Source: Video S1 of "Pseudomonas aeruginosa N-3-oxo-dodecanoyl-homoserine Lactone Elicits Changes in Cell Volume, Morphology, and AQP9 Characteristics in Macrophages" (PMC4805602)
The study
The authors culture human primary macrophages, differentiated for 7-8 days from blood donor monocytes, and test whether a quorum sensing signal molecule of the bacterium Pseudomonas aeruginosa, 3O-C12-HSL, affects the cells' shape, area and volume and their water channel aquaporin 9 (AQP9).

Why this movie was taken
It is the vehicle control of a set of five live 2D movies. These macrophages received only 0.02% DMSO, the solvent for the signal molecule; the other movies show cells given the signal molecule, an AQP9 inhibitor, or both. The cells were replated, left to adhere for 2 h and filmed in serum-free medium at 37°C and 5% CO2 with a JULI bench-top microscope inside the incubator. It is a single greyscale panel; no fluorescent marker is described for this imaging. Images were taken every 1 min for 3 h (180 frames). No clock or scale bar is visible in the frames shown.

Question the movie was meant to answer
What do the shape, spread area, protrusions and movement of macrophages do over 3 h without the bacterial signal?

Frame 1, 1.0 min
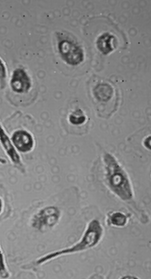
These human macrophages have had two hours to re-adhere after replating, and most have already spread a thin skirt of lamella around a thick cell body that holds the nucleus, vesicles and probably vacuoles. Contrast here comes from differences in thickness and refractive index, so bodies stand out while lamellae show only as faint rims.

In macrophages generally, branched actin assembly pushes lamellipodia and ruffles outward, integrin adhesions and podosomes grip the substrate, and myosin II contraction pulls in the rear. AQP9 is thought to help by letting water enter locally where the membrane swells and protrudes; neither AQP9 nor actin is visible here. With only DMSO present, the movie will show how much the cells reshape and move on their own, the baseline for judging the bacterial signal.

The population starts out mixed. Several cells have broad, rounded or one-sided lamellae, as in the upper group. Others are polarized: one spindle-shaped cell has a narrow extension, and the lower cell has a compact body drawn into a very long process, perhaps a tail still stuck to the substrate. A small compact cell between them bears only short projections, so it is probably poorly spread or retracted. A single frame cannot show which edges are advancing.

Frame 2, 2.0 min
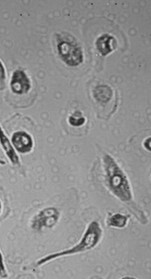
Over one minute the macrophages rework their edges while their bodies stay essentially in place; a small shift shared by every cell is the dish settling, not crawling. The small compact cell beside the spindle-shaped one keeps its dense body, but its projections rearrange: spikes stand at its corners in both frames, and one on the side toward the lower cell folds back toward the body. It is therefore remodelling only its attachments, probably as cortical myosin pulls against a few adhesion points, although new spreading between those points would look similar.

In the broad cells, lamellar margins change more subtly. The rounded cell next to the elongated cell at the left keeps its lamella, but the folds along its rim are rearranged, and one upper-group cell has a more distinct fold on one side. These are probably ruffles, where actin lifts poorly attached membrane. Neither cell clearly gains area, and the long process of the lower cell remains extended. Without the bacterial signal, local edge activity is thus already under way, but one minute shows no net migration.

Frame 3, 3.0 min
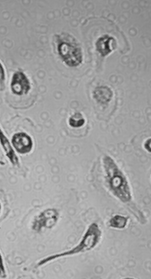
The macrophages keep turning over folds at their edges without moving their bodies, so membrane activity remains local. In the upper-group cell beneath the other two, the pronounced fold along one side has largely disappeared within a minute, while its thin lamella remains. This supports a transient ruffle: actin probably lifted the margin, then the fold flattened or was drawn back as the network disassembled. Its neighbour now has a sharper rim around its broad lamella, but rims look clearer in other cells too, so a small focus shift could contribute.

The small compact cell has lost some of its pointed corners and its outline is tighter. That favours release of attachments and contraction over the new spreading considered earlier. The lower cell keeps its long process, and a faint arc now lies beyond its blunt end. This may be a thin lamella opposite the tail, but one frame cannot establish that it is advancing.

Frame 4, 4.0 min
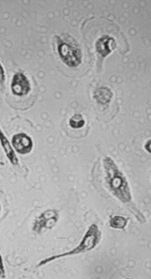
The macrophages hold their spread shapes while remodelling small parts of their margins, and no body clearly migrates. In the small compact cell, the body keeps its size while thin spikes again stand out at its corners. This fits membrane being tethered at a few adhesions, probably as retraction fibres, although new filopodia could look similar. The corners are therefore not simply being lost, as the last note implied.

The upper-group cell with a fan-shaped lamella shows a darker fold along one flank of the fan and a more distinct stalk behind its body. That is a front-and-tail layout, but slightly changed focus could sharpen both, and the fan has not clearly advanced.

By contrast, the two neighbouring rounded cells at the left keep their lamellar arcs in nearly the same places, and their large clear compartments persist. Not every edge fold is short-lived: some margins probably balance actin assembly against inward flow, or are held by adhesion.

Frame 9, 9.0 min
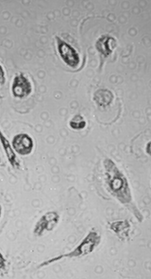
The macrophages now redistribute their spread area: some edges advance while others collapse, with little body movement. The small compact cell re-spreads. Its spiky body stays compact to about 6 min, then flattens and pushes an irregular fringe out on the side away from the lower cell. Its earlier rounding was therefore a pause before spreading, not lasting retraction; actin probably drove the new protrusion once the cortex relaxed or new adhesions held.

The lower cell does the opposite. The arc beyond its blunt end folds, shrinks to a small knob by 6 min and is not rebuilt, while the blunt end draws back slightly. That lamella probably lost adhesion and was pulled in, so it was not a stable leading edge.

In the upper group, one cell narrows to a spindle as its broad rim becomes a close, dark crescent, probably a ruffle, and the fan-shaped cell loses margin on one flank. The pale cell beneath them extends a smoother, rounder lamella to one side.

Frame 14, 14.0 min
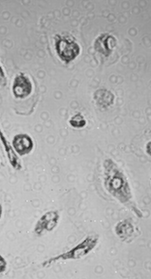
The macrophages change which side of the cell holds spread membrane, and one upper-group cell reverses its polarity. The dark crescent beside the narrowed cell moves steadily in against its body and is gone by about 13 min. From about 12 min, a thin lamella becomes visible on the opposite side while the body shortens and rounds. The crescent was therefore a lamella being withdrawn; probably actin assembly (Rac-driven in other cells) weakened there and strengthened across the cell. Its fan-shaped neighbour spreads a veil around its stalk, blurring its front-and-tail layout.

The lower cell shortens from both ends: its process thickens and its tip retracts, while the blunt end and the clear compartment shift toward that process. Myosin contraction probably pulls the body along the adhesions still holding the process, so calling it simply a trailing tail now looks uncertain.

The small compact cell rounds into a disc with a thin skirt, consistent with continued spreading. The pale cell's lamellar rim fades, which could mean flattening or withdrawal.

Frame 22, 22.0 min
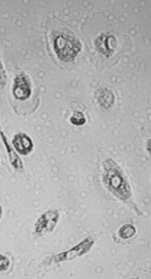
Several macrophages spread while one draws in, and the lower cell appears to turn its old tail into a front. Its process tip is still narrow at 15 min, then flattens from about 17 min into a pale, frayed fan, while the opposite end pulls back slightly and the clear compartment moves farther toward the fan. Actin probably now protrudes where the process was anchored, as myosin draws the body forward.

The small compact cell reverses: its disc gathers into a smooth, sharply outlined oval by 21 min, leaving a fringe on one side. The spreading noted earlier was therefore temporary; adhesions probably released as cortical tension rose.

The darker of the two topmost cells loses its pointed base, and its body becomes broader and paler, with a lamella clear around the base by 21 min. Its body also shifts by about a quarter of its width toward the side where its new lamella opened, so its reversed polarity is producing real movement. The small dark, cap-like cell near the centre switches front: the lamella seen beneath its dense base in the first minutes has gone, and a thin one now rims the opposite, domed side. The spindle cell's extension thins, but its body stays put.

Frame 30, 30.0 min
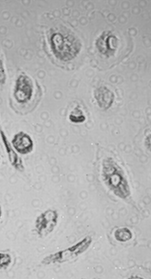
Spreading now dominates over retraction, and most of the macrophages do it without travelling. The darker topmost cell is the exception: its body pales, by about 27 min a continuous lamella rings its base, and since 9 min it has moved about half its own width away from its neighbour, toward the side where its new lamella formed. Flattening and crawling therefore go together here, probably because actin protrusion on that side gains lasting adhesion. Its neighbour gains a clearer, wider lamellar margin.

The small compact cell reverses again: its smooth oval shifts toward the fringe it had kept, and from about 26 min a thin skirt spreads around it. Its retained fringe probably served as an anchor for renewed actin protrusion. The spindle cell's extension keeps thinning and fading while a lamella appears around its opposite end, so it is gaining front-rear polarity, although its body moves only slightly.

In the lower cell, the clear compartment and granular cytoplasm advance into the former tail as the blunt end draws in. This supports myosin-driven forward transport, but the pale fan narrows, so protrusion there is not sustained. The oval cell beneath the darker topmost one keeps its far margin while its rim fold shifts up one flank, a local redistribution.

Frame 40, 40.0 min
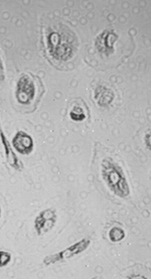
The macrophages keep exchanging spread membrane between sides, and the small compact cell now shifts with it. Its oval body rounds up and moves about half its width toward the side where its skirt had crumpled by 33 min, mainly between 35 and 38 min, while the skirt shrinks to a narrow rim. Probably adhesions on that side held while contraction pulled the body over, so the renewed spreading was again brief.

The oval cell beneath the darker topmost one advances and sharpens one flank into an angular edge as its opposite rim narrows, consistent with actin assembly concentrating locally. The cap-like cell's lamella also becomes lopsided, with a stronger ridge along one side.

In the darker topmost cell, travel slows while granular cytoplasm gathers into a rounded central patch and the surrounding body pales, suggesting further flattening with organelles kept central. The spindle cell widens its lamella as its extension fades further.

The lower cell's pale fan disappears and both ends draw in slightly, leaving a blunter rod: its conversion of tail into front has stalled.

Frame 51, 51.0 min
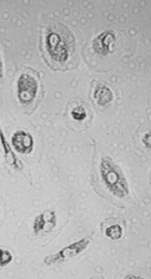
The macrophages now even out their spread margins: one-sided edges relax and lamellae become more continuous, while bodies barely move. The cap-like cell shows this best. Its strong side ridge fades after about 42 min, and by 51 min a thin lamella surrounds the whole body, including beneath its dense base. Actin assembly there has probably shifted from one sector to the entire edge. The oval cell beneath the darker topmost one loses its angular flank by about 45 min and its body broadens and pales, so that advance was transient and gave way to flattening rather than a lasting front.

In the darker topmost cell, granular cytoplasm condenses from a round patch into a narrower band beside the clear compartment, leaving more pale, thin cytoplasm on the other flank. Its neighbour's lamella becomes smoother and rounder on the side facing it.

The small compact cell rebuilds a skirt by about 44 min, this time mainly on the side toward the spindle cell, and its body becomes lobed as it inches that way. A thin spike appears at the lower cell's nearer end, either a filopodium or a retraction fibre; the rod itself stays stalled.

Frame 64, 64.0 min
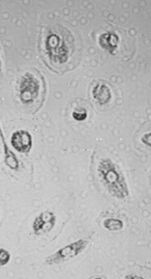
The macrophages polarize again, and the neighbour of the darker topmost cell now reverses its front. Its broad, rounded lamella, still distinct at 53 min, fades and is gone by about 60 min, while a thin arc becomes clear on the opposite side. Its body compacts and shifts toward that arc, trailing a pointed base. Actin assembly has probably moved across the cell as adhesions on the old side released and myosin drew the body over. The smooth lamella noted at 51 min was therefore not a lasting front.

The small compact cell glides about half a body width toward the spindle cell, into the skirt it had built there, and flattens into a transverse oval. The skirt then crumples to a ragged fringe, so the advance outruns new protrusion.

The oval cell beneath the darker topmost one builds a sustained crescent-shaped lamella on one flank, and the darker cell's own basal lamella extends slightly. The elongated cell at the left becomes teardrop-shaped as its process thins, suggesting that its contents are moving into the broader end.

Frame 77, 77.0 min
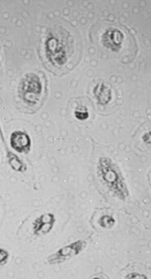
The macrophages again swap one-sided fronts for broader spreading, most clearly in the neighbour of the darker topmost cell. Its pointed base rounds in by about 68 min, its body flattens into a granular oval, and by 75-77 min a wide lamella surrounds much of it. The polarity suggested at 64 min was therefore short-lived; actin assembly has probably resumed around most of the edge as rear tension relaxed.

The small compact cell turns aside from the spindle cell: its transverse body gathers into a smaller rounded one from about 68 min, shifts sideways, and an angular lamella opens on that flank. The corners suggest adhesions pinning an edge under tension.

The elongated cell at the left moves its body away from its long process, while its thin leading margin narrows toward a small-tipped projection. The rounded cell beside it gains a faint lamella on its opposite side. The cap-like cell's skirt widens toward the lamella of the pale cell beneath the topmost pair, and its body edges the same way; contact between the two skirts is uncertain.

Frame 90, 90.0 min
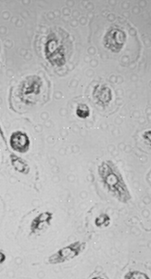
The macrophages open new fronts while older margins persist or relax, so spread area changes more than body position. The oval cell beneath the darker topmost one shows this most clearly. From about 79 to 86 min it pushes a wide lamella with a thick, angular rim from the flank opposite its earlier crescent, yet keeps that crescent. Actin assembly has probably begun at a second site, so this is two-sided spreading rather than a reversal.

The small compact cell loses its lamella's sharp corner by 81 min, then its body compacts and shifts slightly into the lamella, leaving a ragged margin. Adhesions pinning the corner probably released as myosin drew the body in.

The spindle cell's thin extension is gone by about 83 min as a smooth lamella becomes clearer along one flank; its body shifts slightly away from the lost extension, probably because tension there is released. The cap-like cell rounds up and its skirt fades on the free side as it edges closer to the pale cell, whose lamella now forms a complete ring reaching toward it. The lower cell still does not advance, with a fine thread beyond one end by 86 min, probably a retraction fibre.

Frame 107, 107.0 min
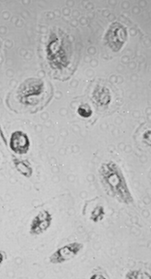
The macrophages continue to swap spread area between neighbours and between sides, and the small compact cell shows that one edge can cycle quickly. Its ragged margin tightens into a sharp rim by 96-99 min, breaks up by 101-104 min, and a new angular rim stands there at 107 min, while the body advances about half its width along the spindle cell's flank without closing on it. Actin probably rebuilds protrusion repeatedly on this side, each time outlasted by inward flow or adhesion loss, yet the body still gains ground.

The neighbour of the darker topmost cell loses most of its wide lamella: the margin becomes scalloped around 99-101 min, then fades, and the body regains a pointed base, consistent with contraction against a remaining attachment. The darker cell itself extends its basal lamella. The oval cell beneath it keeps its margin but rounds off the angular corner, so local tension there has probably eased. The cap-like cell turns its domed side toward the pale cell and presses up to that cell's lamella.

The cell beside the small compact one, on the far side from the spindle cell, rounds its body as a broad, very thin lamella becomes visible from about 99 min. The lower cell draws in to a stubbier shape without advancing, and its fine thread is reduced to a faint remnant beyond its end.

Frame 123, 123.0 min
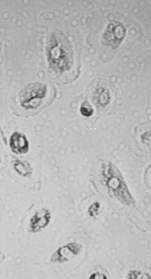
The macrophages again trade contraction for spreading, while two of them come together. The cap-like cell has kept moving toward the pale cell in small steps, and by 123 min its domed side has flattened and come to a point along the edge facing that cell's body, with only a narrow gap between them. Persistent protrusion on one side probably carries it there; whether the pale cell attracts it cannot be told.

The neighbour of the darker topmost cell recovers the margin it had lost. A lamella appears beneath its body by about 110-112 min, then opens on both sides by 118-123 min while the body becomes angular. Its earlier retraction was thus reversible. The darker topmost cell shows the opposite phase: its basal rim sharpens to about 115 min, breaks up by 120 min, then persists mainly on one flank, suggesting that folding and inward flow overtake local protrusion.

The oval cell beneath it draws in its far margin and shifts slightly toward the flank facing the cap-like cell, turning two-sided spreading into a bias. The small compact cell moves into its angular lamella as that rim fades after 115 min. Beside it, the broad thin lamella gives way to a narrower rim, while the spindle cell gains a ruffled flank. The lower cell has drawn in to about 70% of its length at 40 min, so it is slowly contracting rather than inert.

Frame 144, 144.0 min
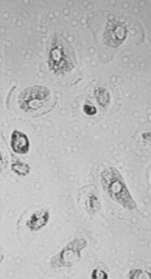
The macrophages now favour spreading, and the small compact cell makes one of its largest shape changes so far. Its dense body begins to pale by about 127-130 min, throws up ragged folds at its leading edge, in the direction it has been travelling along the spindle cell, around 133-137 min, then lies thin and broad behind an angular lamella. Relaxed cortical tension with renewed actin protrusion is a likely cause. The lower cell, with its large clear compartment, also pales and flattens, ending its slow contraction. One end broadens, and a concave edge forms by 141-144 min, probably membrane stretched between adhesions.

The cap-like cell comes to lie against the pale cell: from about 128 min their facing sides form a straight, shared-looking boundary that persists to 144 min. That fits cell-cell contact, but overlap cannot be excluded.

The oval cell beneath the darker topmost one rebuilds its far margin from about 127 min into a strong crescent while keeping the opposite rim, so the bias noted at 123 min was temporary. The neighbour of the darker topmost cell holds wide lamellar arcs on both sides.

The darker topmost cell instead tapers into a teardrop as its upper margin withdraws, retaining a broken basal rim. The spindle cell's ruffles fade.

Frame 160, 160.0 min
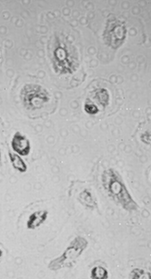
The macrophages rebuild margins after local collapse, and the small compact cell again shows one edge cycling. Its lamella's smooth arc breaks up by 147-149 min and leaves a dark knot at the corner, probably folded membrane held by a remaining adhesion. By 157-160 min a ruffled, angular margin stands farther out there and the body has shifted slightly toward it, so renewed actin protrusion has probably outpaced inward flow.

The cell beside it loses its arc, then from about 155 min shows a very wide, thin lamella reaching toward the small cell, while its body narrows.

The darker topmost cell loses its teardrop polarity as a lamella extends around nearly the whole cell. The oval cell beneath it dismantles its strong crescent by about 155 min, and its body rounds.

The lower cell withdraws a side limb and straightens, probably through lost adhesion and contraction. The lower of the two left-hand cells tightens from a ragged patch into a smooth spindle, so contraction persists amid the spreading.

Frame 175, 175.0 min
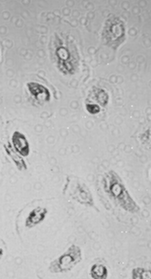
The macrophages end this interval still out of step with one another. The oval cell beneath the darker topmost one contracts sharply: its broad, pale body holds until about 162 min, then gathers over about 10 min into a dense, angular one, fastest between 167 and 170 min. Its clear compartment persists and a folded lamella remains on the flank facing the darker cell. A burst of myosin contraction is a likely cause, with adhesions there holding the edge.

The lower cell shortens from its broad end and widens from about 165 min, losing the long, bent outline it had stretched into. The small compact cell does the opposite of contracting: it spreads paler and broader behind its ruffled margin, and its pointed rear is drawn into a fine thread, so it is now polarized, creeping forward by only about a third of its width.

The spindle cell opens a folded lamella along the flank facing it by 173 min. The lower left-hand cell loses its smooth spindle shape and flattens into pale, parallel folds, so its tightening was brief. The neighbour of the darker topmost cell loses its outer lamellar arc and regains a pointed base.

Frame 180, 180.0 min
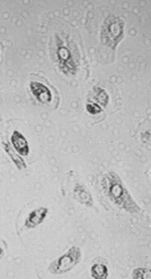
The macrophages finish as they began, reworking their edges independently rather than migrating together. The oval cell beneath the darker topmost one turns its contraction into a bias: its dense body shifts slightly toward the flank facing that cell, the granular fringe behind it thins, and by 179-180 min the broken folds ahead form a more continuous lamellar arc. Adhesions on that flank probably held as myosin pulled the body over and actin rebuilt the edge.

The small compact cell's dark ruffle breaks up after 176 min and its rear thread fades by 180 min, so its polarity is weakening. The cap-like cell shows a clearer lamella beneath its dense base while still lying against the pale cell, and the darker topmost cell's ruffled upper margin settles into a smoother rim.

Without the bacterial signal, then, these cells repeatedly spread, contract and switch fronts over 3 h. Most end within about one body width of where they were once the dish had settled, but the small compact cell has travelled about three body widths and the cap-like cell has moved steadily up to its neighbour. Any effect of 3O-C12-HSL or AQP9 inhibition must be judged against this active, variable baseline; these 2D outlines cannot report volume or AQP9 activity.

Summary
These macrophages, re-adhered for 2 h before filming, continually redistribute spread membrane. In macrophages generally, actin pushes lamellae outward, adhesions hold them and myosin draws the body in; this movie shows only the resulting shape changes. Cells run this cycle independently. The lower cell withdraws most of its long process by 14 min, moves toward the former tail, slowly contracts to about 70% of its 40 min length by 123 min, then flattens and bends by 144 min before shortening again. The darker topmost cell reverses its polarity at about 12 min, crawls most of a body width by 40 min while flattening, and later returns almost to where it began. Its neighbour repeatedly switches fronts, regaining lamellae on both sides by 123 min and a pointed base by 175 min. The oval cell beneath the darker topmost one spreads on two sides by 90 min, then contracts between about 162 and 172 min.

The small compact cell alternates spreading and rounding, but its moves add up: from beside the spindle cell's tail it first backs away, then glides along that cell's flank to lie alongside its nucleus-like compartment by 180 min, about three body widths from its start.

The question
Without the bacterial signal, macrophages remain adherent and diverse in shape. Most keep or rebuild lamellae, protrusions come and go within minutes, and spread area rises and falls in different cells at different times. Movement ranges from little net displacement (the spindle cell, and the darker topmost cell despite its out-and-back path) to clear travel (the small compact cell; compare 1, 51, 123 and 180 min), without a shared direction. The small shift shared by all cells before about 9 min is settling of the dish.

The movie answers the question partly. Shape and protrusion behaviour are clear at 14, 51, 123 and 180 min, but faint lamellae and changing focus make area uncertain. This one small field lacks a scale bar, and outlines reveal neither volume nor AQP9. Continued flattening of several cells also means the baseline may not be steady.

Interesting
First, the cap-like cell switches its lamella to its domed side by 22 min, then moves toward the pale cell beneath the topmost pair by about one and a half of its own widths along the straightest path in the field, while the pale cell hardly moves. The two share a straight boundary from about 128 min to the end. The approach is clear; true contact, overlap or early engulfment cannot be distinguished. Membrane dyes in two colours and confocal stacks would separate these, while many tracked pairs would test attraction against chance.

Second, the clear, rimmed compartment in several cells follows how spread the cell is. It widens by roughly a fifth in the spindle cell and a third in the oval cell by 51 min as they flatten, and in the darker topmost cell it is narrowest at about 9-10 min, when that cell is drawn into a spindle, and wider later. A dark spot inside favours a nucleus with a nucleolus over a swelling vacuole; in mesenchymal stem cells nuclear shape is quantitatively tied to cell spreading (PMC4177564). Focus could contribute, so confidence is moderate. A DNA dye, fluorescent dextran and 3D imaging would identify it, and AQP9 inhibition would test water involvement.

Third, the small compact cell moves through repeated cycles of spreading and body shift. Alternating actin protrusion and contraction could drive this. I am confident of the repeats, but not of a regular rhythm. Its steady spacing from the spindle cell may be chance, or that cell's lamella may limit its path. Edge tracking with actin and myosin reporters, plus low-dose myosin or Arp2/3 inhibition, would test it.

